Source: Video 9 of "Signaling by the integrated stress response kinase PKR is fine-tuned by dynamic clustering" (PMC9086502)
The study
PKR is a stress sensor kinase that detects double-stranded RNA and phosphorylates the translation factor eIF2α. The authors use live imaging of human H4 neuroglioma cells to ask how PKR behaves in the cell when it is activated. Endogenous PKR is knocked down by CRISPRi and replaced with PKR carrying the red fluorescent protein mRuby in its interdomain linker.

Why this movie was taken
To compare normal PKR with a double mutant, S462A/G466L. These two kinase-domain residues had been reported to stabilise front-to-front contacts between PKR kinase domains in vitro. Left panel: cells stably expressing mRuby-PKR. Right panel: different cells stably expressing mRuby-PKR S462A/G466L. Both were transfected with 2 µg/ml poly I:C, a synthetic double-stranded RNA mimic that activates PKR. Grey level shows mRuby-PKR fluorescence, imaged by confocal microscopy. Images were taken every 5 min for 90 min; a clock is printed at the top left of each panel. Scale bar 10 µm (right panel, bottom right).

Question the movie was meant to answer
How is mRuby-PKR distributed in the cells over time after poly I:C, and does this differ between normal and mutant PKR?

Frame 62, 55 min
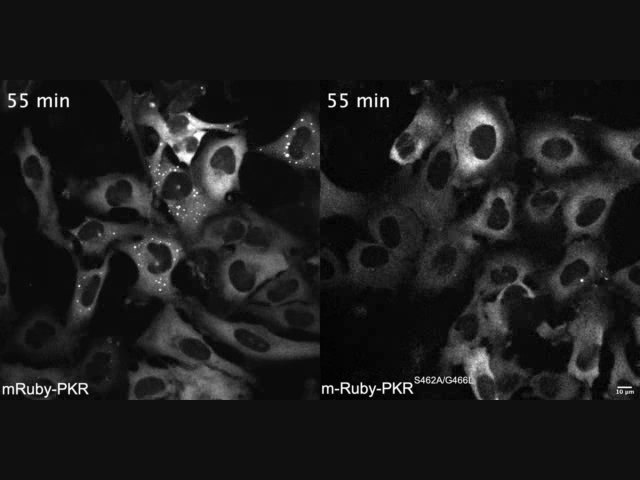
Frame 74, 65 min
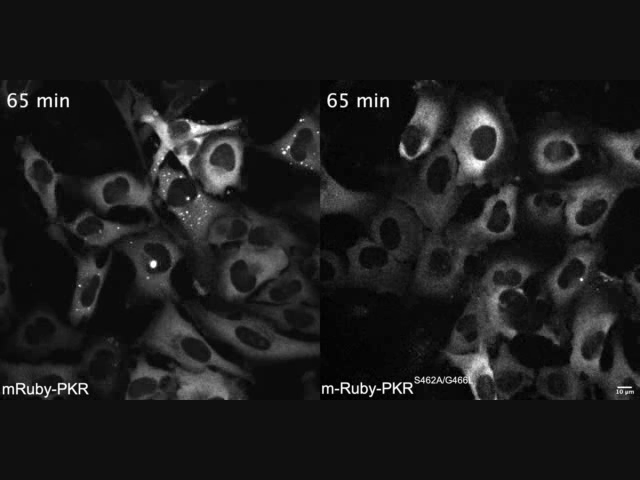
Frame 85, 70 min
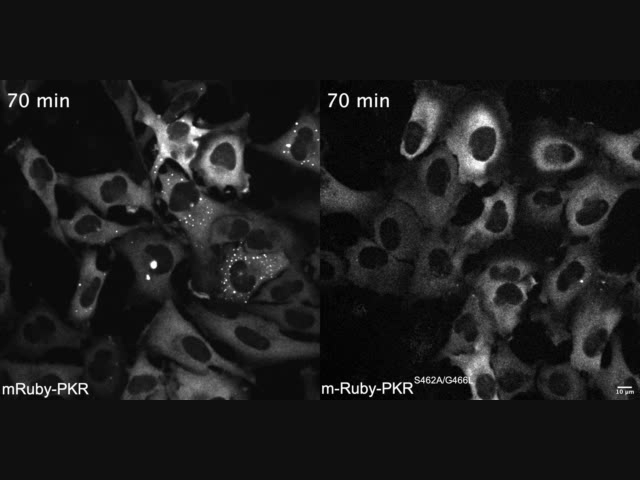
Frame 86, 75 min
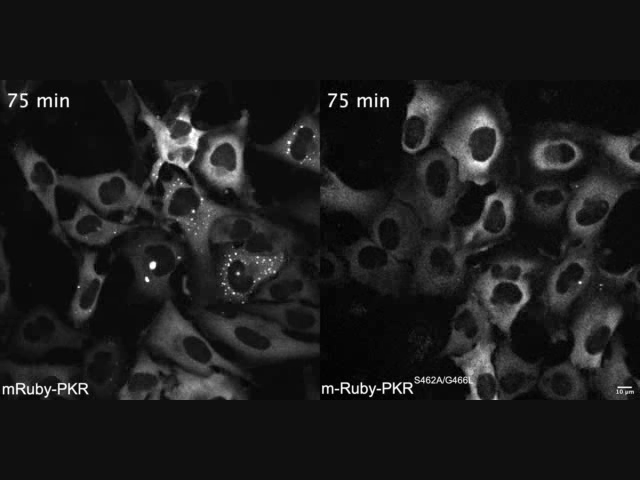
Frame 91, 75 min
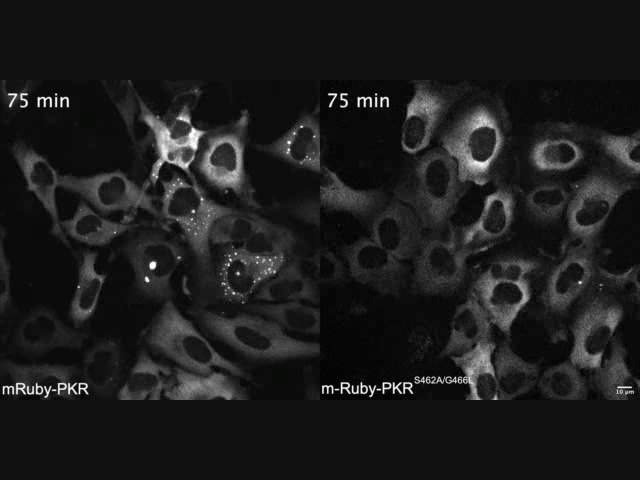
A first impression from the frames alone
Scattered PKR clusters collapse into one juxtanuclear body within about 5 min, with the cytoplasm draining. Seen: many puncta persist for about 45 min. Between 55 and 60 min most vanish while a large bright body appears in the nuclear notch, where a small punctum had sat since about 20-25 min. The cytoplasm then becomes dim and nearly free of puncta, and a second body is present just below by 70 min. The two stay separate to 90 min. Inference: this looks like a late, abrupt change of state, not steady coarsening. It could be growth of one assembly at the expense of the others, dynein-driven collection at the centrosome (aggresome-like), or capture by an autophagic or RNA-storage body. If it sequesters PKR, it could switch signalling off or protect it. A thinner, more spread cell could explain part of the dimming.

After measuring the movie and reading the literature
Late PKR body forms as smaller clusters fade
In one cell, small clumps of a virus-RNA sensor faded, one clump up to about 5 µm wide appeared beside the nucleus within a 5-minute interval, and the remaining sensor dimmed by more than half; the cause, perhaps a late-arriving lump of RNA, was not tested.

One of six boxed clustered normal-PKR cells in this movie swaps dozens of small clusters for a large body in its nuclear notch, two smaller bodies and a dim cytoplasm. The cause is untested: the RNA is not labelled, there is no P-body marker and there is one focal plane.

The event itself is real. The body grows from 4 to 35 px between 55 and 60 min, is 46 px at 65 and stays near that size to 90 min. Between 55 and 75 min diffuse PKR falls 56-59% against each of four reference regions.

"Collapse" overstates it. Spots fell from 41 at 40 min to 24 at 55 min, before the body was seen, then to 11 and 4. The nuclear edge was softest at 55 min, so defocus may explain part of that early fading; it was sharp again at 60 min. Spots show no clear sweep towards the notch. Draining took about 15 min longer than the body's appearance. Thinning was not measurable.

Other movies support one part and speak against another. At 1-min sampling, four of four large bodies checked (three in Video 3, one in Video 1) appear within a single step. The Video 3 bodies nearly lack P-body marker, and free PKR then declines in that cell. But the small clusters remain in both, and in Video 3 become more numerous. In Video 8 small clusters do decline beside a lasting large body, with little draining. Videos 6 and 7 show no collapse. The whole sequence repeats in none of five. A further cell in this movie lost its spots with no body.

I favour sudden exposure of a poly I:C deposit that captures PKR, because Corbet and colleagues saw PKR gather on labelled poly I:C and new foci form later in the same cell. This does not by itself explain the loss of the small clusters. Growth of the earlier notch spot, within 2 px, is the main rival.

The source paper reports large P-body-free clusters, one in a nuclear notch (Fig S2A), and its Fig 4D shows the Video 8 decline. Figs 5B and S5A, which plot this experiment, average over cells. I found no description of the late birth with loss of clusters and free PKR. What is left as new is that combination, in one cell.

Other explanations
1. Ripening or competition: the existing notch spot grows at the expense of the others (about 25%). For: same site; puncta fall before and during growth; in V8 spots fall from 47 to about 8-18 while one large body lasts. Against: 2.6-fold jump in 5 min, the notch spot was itself dimming before (246 to 130), and 4 of 4 large bodies in V1/V3 formed within 1 min with puncta retained.

2. Focus change or cell thinning as the main cause (about 15%; likely a contributor). For: single plane; softest nuclear edge at 55 min; nucleus looks rounder late. Against: edge recovers at 60 min, body size is stable for 25 min, four references do not share the fall from 55 to 75 min. A body already present out of plane cannot be excluded.

3. Sweeping to the centrosome or aggresome (about 5%). For: juxtanuclear notch; median distance shortens slightly. Against: puncta vanish at a distance; three bodies stay apart, one on the far side of the nucleus.

4. Autophagic or lysosomal capture (about 4%). Against: no LC3 or LAMP1 overlap in the source, though that was not this event.

5. Encoding artefact (under 1%): the change sits at a true image step and persists through seven time points.

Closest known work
PMC9388085 (Corbet et al. 2022; passages opened) is nearest: PKR gathers on poly I:C, foci contain dsRNA, fuse and split, and a new focus can form later in the same cell. Left as new: loss of the earlier small clusters and draining of cytosolic PKR around a late large body, in one cell. Its supplementary videos were not seen, so this may be visible there.

PMC9086502 (source; passages and figures opened): same large, P-body-free juxtanuclear class; its birth and what follows are not described. Fig 4D partly shows the loss of small clusters.

PMC11234502 (review): search result only, not opened.

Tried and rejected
Nuclear area as a test of thinning: thresholding leaked (548-1,926 px), unused. Nuclear-edge sharpness of this cell after 65 min is contaminated by the bright body, unused. Mass balance: impossible from one clipped plane; visible spots hold about 15,000 of some 95,000 units lost, in a window that includes neighbours. A whole-panel search for large bodies was swamped by labels and bright edges. Fixed boxes on five other clustered cells do not follow movement, so their counts are rough: none shows the whole sequence. V6 and V7 keep their puncta to the end: 134 at 90 min and 65 at 115 min; no collapse. V8 spots fall from 47 at its peak to 16 at the end, but its cytoplasm falls only from about 46 to 40, so it is a partial likeness. Third V3 body: missed at frames 440-470, found between frames 470 and 476.

